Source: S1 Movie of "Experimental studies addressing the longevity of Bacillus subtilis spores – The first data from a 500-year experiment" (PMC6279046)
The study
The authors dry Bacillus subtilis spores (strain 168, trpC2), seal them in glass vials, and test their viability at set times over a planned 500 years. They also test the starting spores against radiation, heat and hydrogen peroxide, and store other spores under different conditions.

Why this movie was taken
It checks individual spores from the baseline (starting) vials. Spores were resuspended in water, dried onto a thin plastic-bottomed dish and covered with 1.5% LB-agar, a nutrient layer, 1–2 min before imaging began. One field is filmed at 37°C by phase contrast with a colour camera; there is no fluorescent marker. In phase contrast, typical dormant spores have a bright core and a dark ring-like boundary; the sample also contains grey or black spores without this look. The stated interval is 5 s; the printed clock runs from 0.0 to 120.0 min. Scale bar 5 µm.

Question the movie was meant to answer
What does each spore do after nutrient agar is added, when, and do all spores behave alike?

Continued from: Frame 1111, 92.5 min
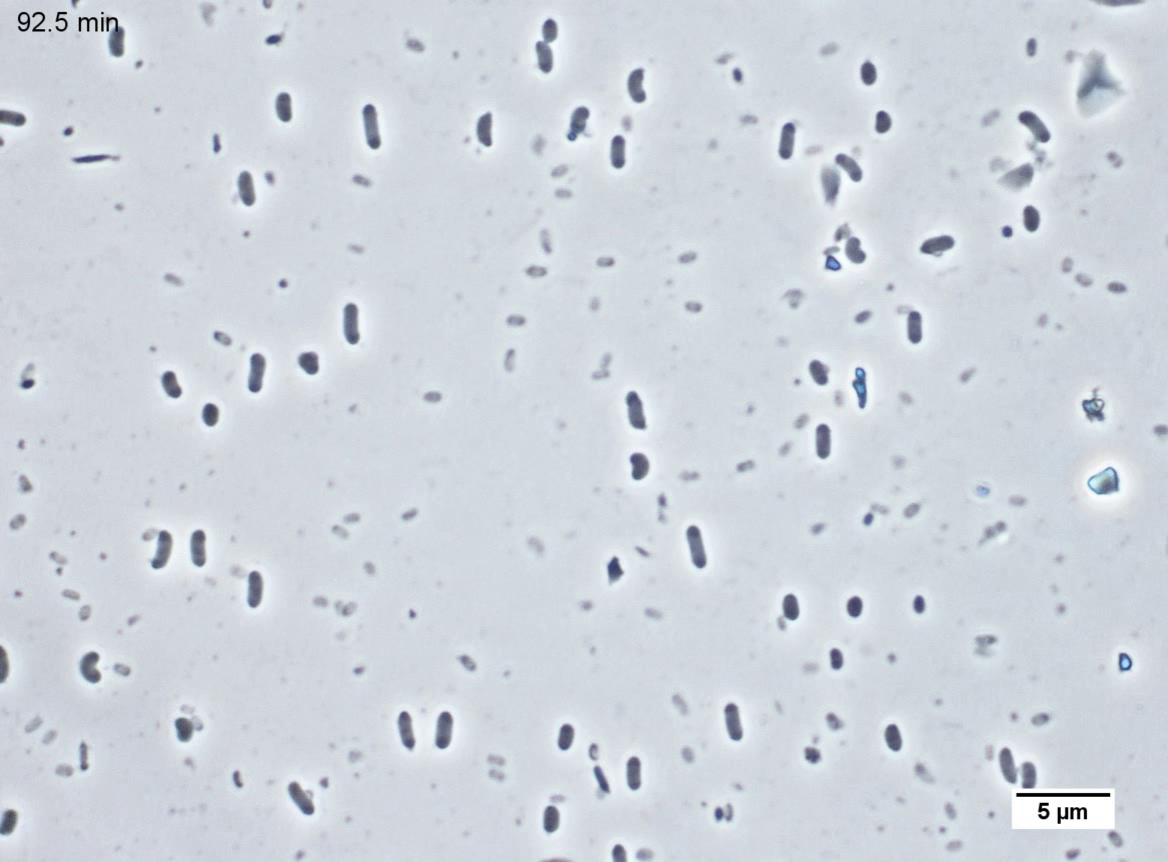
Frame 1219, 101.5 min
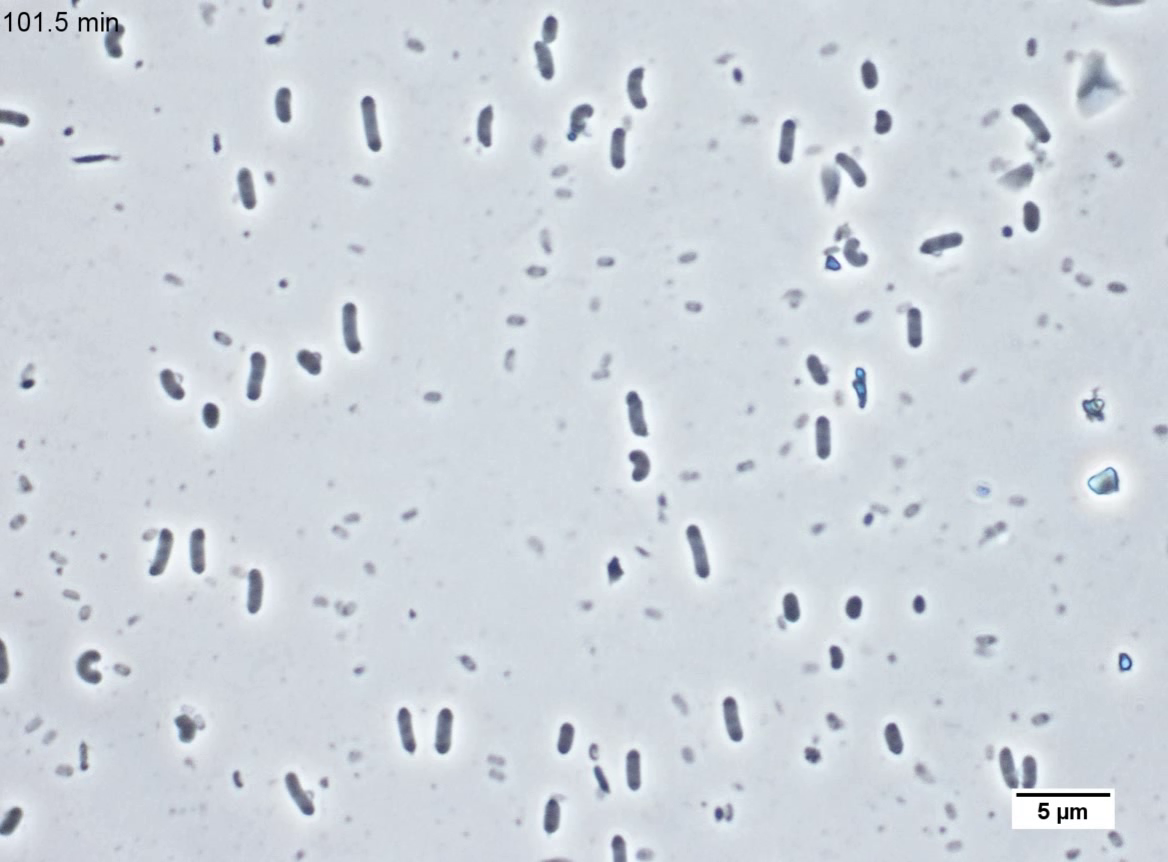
The outgrowing cells keep building wall along the long axis. The longest rods gain roughly a quarter in length in 9 min without obvious widening. If growth is exponential, that rate would double length in about half an hour, plausible for cells nearing vegetative growth in rich medium. No cell has visibly divided.

The coat may now be partly visible, which my last note said it was not: small pale caps or flaps cling to the flanks of several cells, including a rod with a flap along one side and a recent starter that emerges lopsided. These are probably opened coat shells, though adhering debris is possible. Curved cells support a coat that still grips: one C has nearly closed, as expected if both ends are held while the wall between them lengthens. Another cell has curled into a hook with one end lodged against a small clump of debris and the other free, so a held end or uneven wall growth could explain that bend without both ends being gripped.

A few dark ovals still elongate little, but most have enlarged by about a seventh in this interval, which points to late ripening rather than inability to grow out. The last spore to germinate has widened only slightly. The grey bodies stay inert.

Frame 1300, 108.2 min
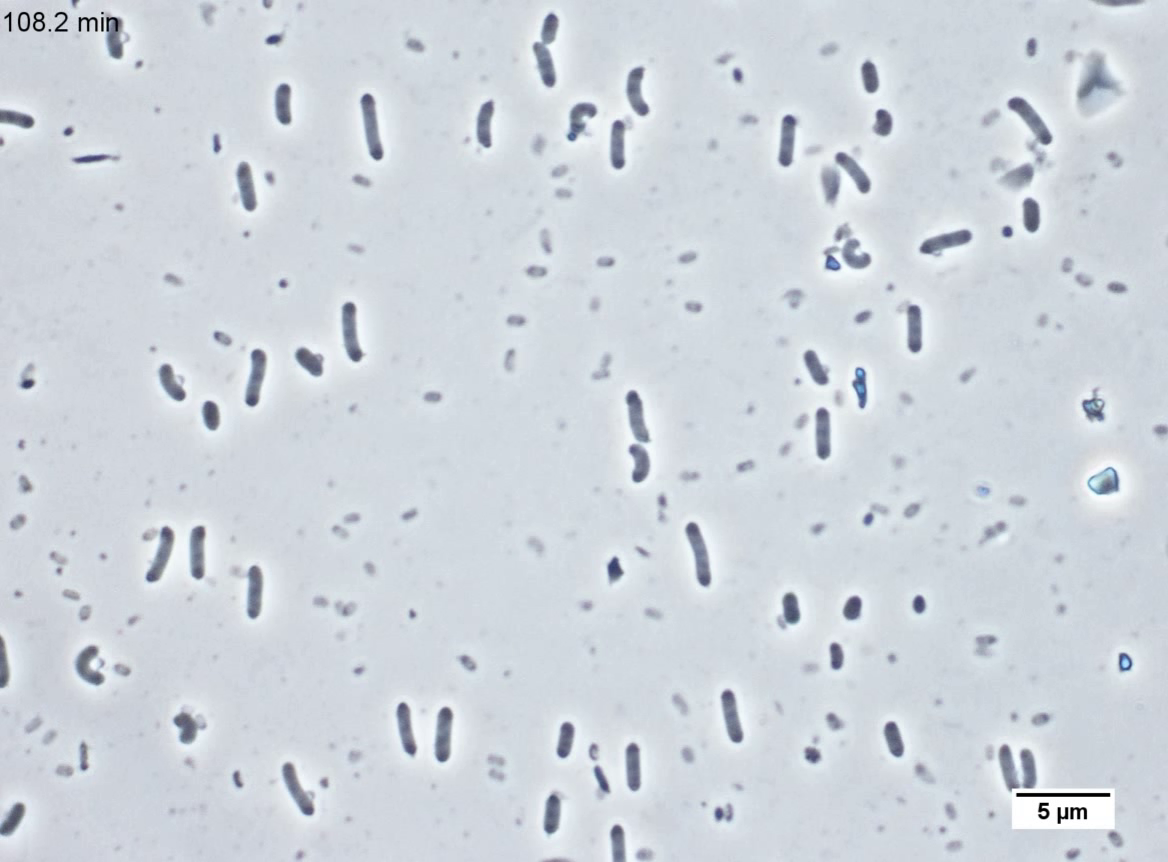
The outgrowing cells are still elongating at a steady pace, and some are probably beginning to slip free of their coats. The longest rods gain about a fifth in length in under 7 min, with little widening. That corresponds to doubling in 25-27 min, slightly faster than before. The leaders are now about 3.6 µm long, yet none shows a clear septum or separates. In other work, the first division waits for chromosome replication and FtsZ-ring assembly, which cannot be seen here.

A near-closed C springs partly open at about 105 min, within some 15 s, and a small pale shell becomes visible between its tips. Wall growth is too slow for such a step, so the shell, probably the spore coat, had been holding the ends together and let go of at least one. A tightly curved cell below a longer rod opens more gradually, lengthening and partly straightening until its upper end reaches that rod. Loosening during growth favours a coat that had held these cells bent over permanently uneven wall growth.

Late starters extend away from pale flaps, probably opened coats, and one compact oval has just become slightly lopsided. A small dark cell below it is also lengthening, by about a seventh. The last spore to germinate, now dark for about 40 min, barely changes; at that age the early spores had not elongated either. The grey bodies remain inert.

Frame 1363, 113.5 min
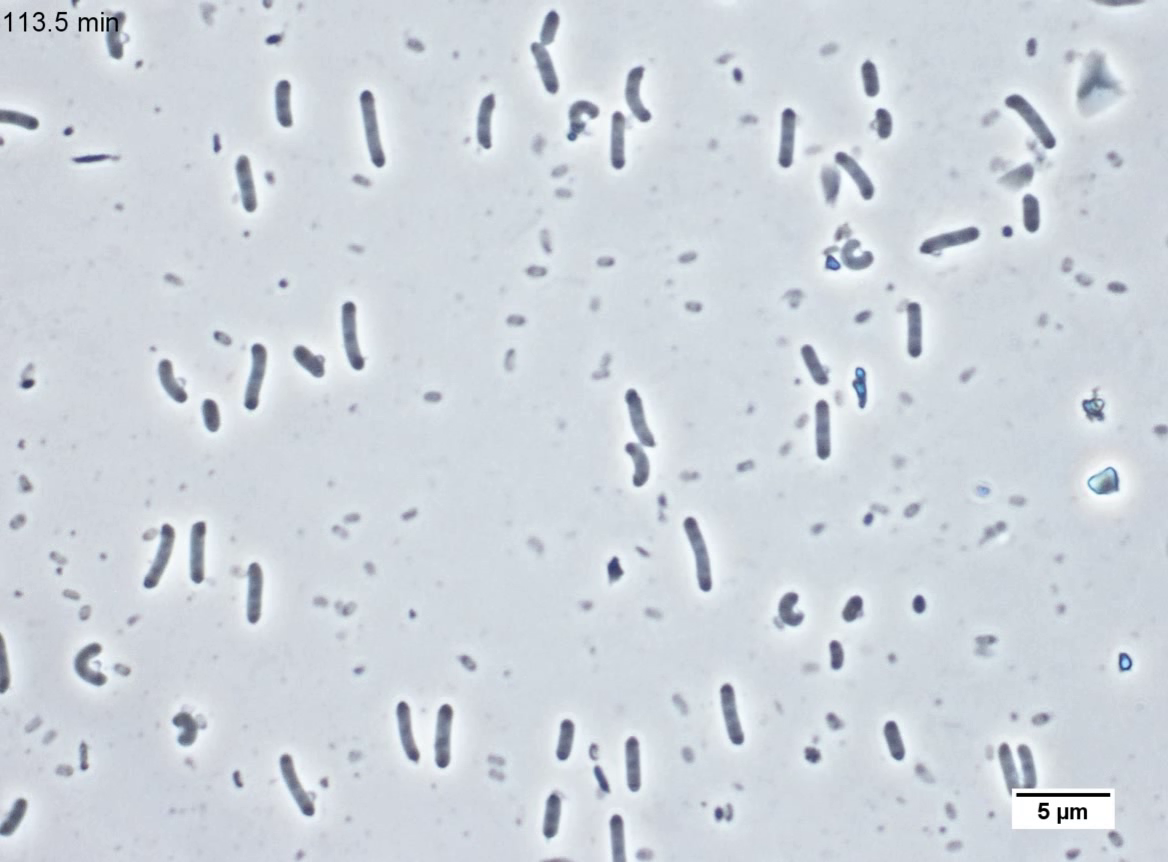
One late-emerging cell has bent sharply, probably because its coat gave way on one side. The short, thick cell beside the row of small dark ovals keeps its compact shape until about 112.3 min, then becomes a C within some 15 s and pushes aside the grey body lying against it. A pale fragment, probably coat, now lies near the mouth of the C. Wall growth is too slow for such a jump. The cell had probably been growing under compression and buckled outward when the coat opened; other work reports a jump in visible area when cells burst from or lose their coats [PMC3607599]. Alternatively, it had already curved out of the focal plane, as a slightly defocused outline just before the jump allows, and rolled flat as the coat released it.

The free rods instead lengthen smoothly. The longest gain about 16% in just over 5 min, to roughly 4.2 µm, so their doubling time has shortened to about 25 min. None clearly divides. The curled cell below its longer neighbour keeps extending, and its tip now slides past that rod's end.

Two of the small ovals near the new C lengthen by about a tenth; the third, the last spore to germinate, does not, having been dark for only about 45 min. The grey bodies stay inert: timing still differs between spores.

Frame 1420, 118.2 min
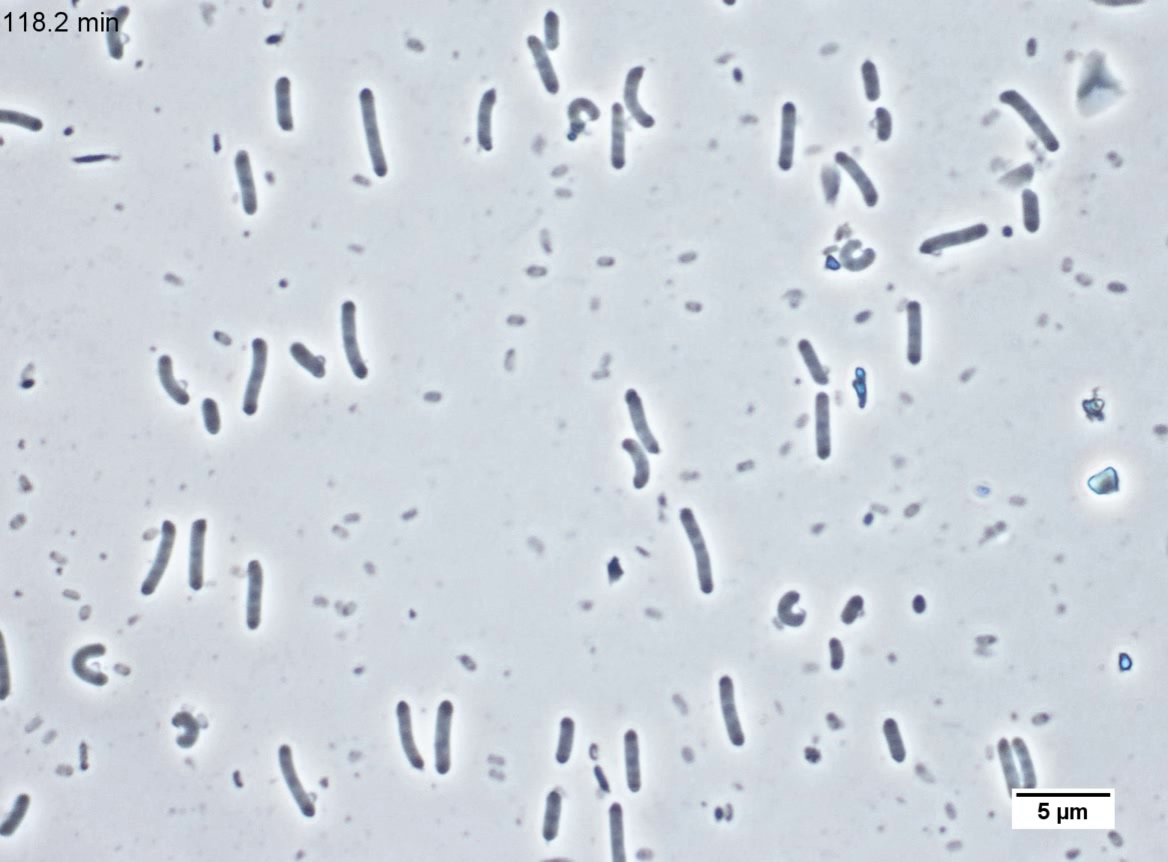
The emerged cells continue rapid growth without dividing. The longest rods gain about 15-16% in under 5 min, reaching roughly 4.8 µm at nearly constant width, which implies a doubling time of about 22-24 min. Since outgrowth began, the leaders have sped up from a doubling time of about 30 min. Part of that is geometry, because only the side wall lengthens and the fixed poles form a shrinking share of the rod, but it also fits a cell whose synthetic machinery is still building up. No septum or separation is clear. Faint lighter and darker bands along some rods might reflect nucleoids, but phase contrast cannot identify DNA here. In other work, *B. subtilis* often builds its septum before any constriction shows, so hidden early division is possible.

Growth is now making neighbours interact: where two rods meet near end to end, the lengthening tips slip alongside each other, including the curled cell and its longer partner. Growth probably drives this sliding, since unattached bodies nearby hold position.

The newly bent C stays bent but enlarges by about a tenth, not far behind the straight rods, so bending has not stopped wall synthesis. A lopsided late starter lengthens. The last spore to germinate, the small dark body near the C, is still oval, slightly rounder than when it darkened. The grey bodies do not change.

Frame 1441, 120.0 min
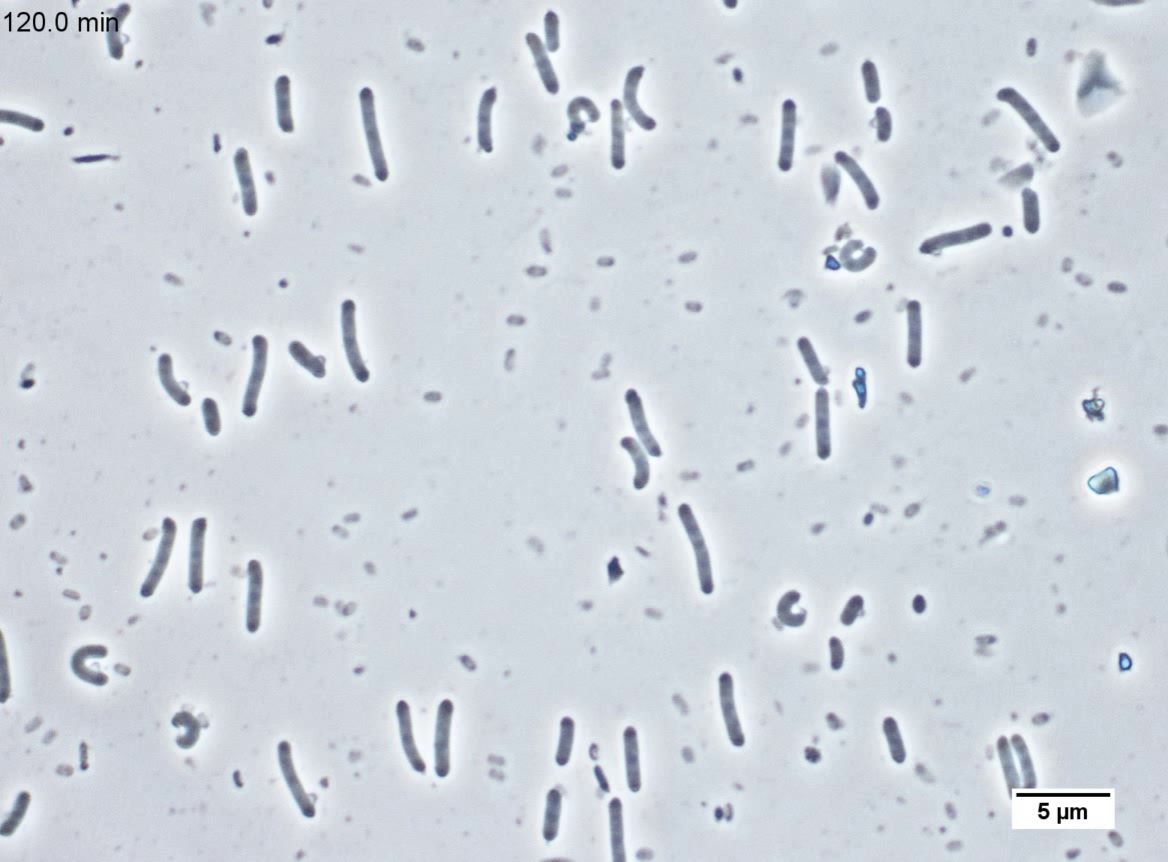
The emerged cells are still building side wall at a steady rate as the movie ends, and none has visibly divided. The longest rods gain about 5% in under 2 min, reaching about 5.1 µm at constant width. So short an interval is a rough measure, but it fits a doubling time near 24 min. Where the rod lies beside the curled cell, its tip slides slightly farther past, as growth would drive. The C-shaped cells stay bent. Coats may still hold some of them, but one C has opened into a U with a pale shell lying between its arms, no longer spanning both tips. Its bend is therefore outlasting the grip, probably because wall was laid down curved or part of the cell sticks to the surface.

Over two hours, then, all the typical spores germinated, mostly within minutes but one after more than an hour, and most grew into rods after about an hour of ripening and slow swelling. They finish at very different lengths, so variable ripening and coat release add to the germination lag. The last germinator remains a small dark oval near one C, but in its 50 min of darkness it has widened by about a quarter, as the early spores did over a similar time, so it is probably ripening rather than dead. The grey bodies never grow here, though two hours cannot prove that every non-grower is dead.

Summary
A dormant spore stays inert because its core is dry and rich in Ca-DPA; from other work, nutrients acting on germinant receptors trigger Ca-DPA release, cortex breakdown and rehydration. Here about two-thirds of the typical bright spores turned phase-dark by 4.7 min and all but one by about 15 min. Each usually took one to two minutes once its rapid drop began. The last faded slowly for over an hour, then dropped between about 65.5 and 68.5 min.

The rehydrated spores then spent about an hour in ripening, which in other work restarts metabolism and protein synthesis. From about 20 min they swelled slowly, first mainly in width. Slight lengthening appeared by 64.7 min and clear rods by 79.7 min. Wall growth along one axis carried the leaders to about 5.1 µm by 120 min, their doubling time shortening from about 30 to about 24 min, without visible division. Some cells curled, probably because opened coats held their ends. By the end, every typical spore I can follow had elongated or become lopsided, except the last to germinate. The grey bodies never changed.

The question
The movie answers this clearly for germination and outgrowth, but only partly for viability. Typical spores share one sequence, bright to dark to rod, but not one schedule. The 0.0, 4.7 and 19.7 min frames show germination; 64.7 and 79.7 show outgrowth starting; 108.2 and 120.0 show unequal progress. Grey bodies stay inert, so they are probably dead or emptied. Dark bodies are mixed: some already dark at 0.0 min became rods, so they had probably germinated before filming, while others never grew. The last germinator had only about 50 min to ripen and swelled much as early spores did in that time, so its lack of elongation says little about viability.

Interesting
1. The spore's long axis predicts the rod's. Most spores share one orientation, and four-fifths of the 36 cells I could follow end within 20° of their starting axis, including two crosswise ones. The cell may keep stored polarity, or the coat may guide it; some late cells that pushed out sideways deviate most. I am confident of the pattern, not the cause. Following MreB in normal and coat-defective spores would help separate these.

2. Release can be sudden. One compact cell became a C within about 15 s near 112.4 min, and another C sprang partly open near 105 min as a pale shell appeared between its tips. The coat probably stores compression, then yields. I am fairly confident; for the first cell, rolling flat after bending out of focus is the alternative. Labelled coat protein and new wall, imaged together, would test this.

3. Late germination mostly just shifts the start. In 30 well-separated spores, those that darkened later doubled in visible size later, but the time from darkening to doubling did not clearly depend on the lag. The last spore's long fade, and its neighbour's, suggest slow Ca-DPA leakage before rapid release, as other single-spore studies describe [PMC6279783]; so some spores may commit early and then stall. I am fairly confident of the dimming, less of its cause. Raman measurement of Ca-DPA in single late spores, over a longer movie, would test this.

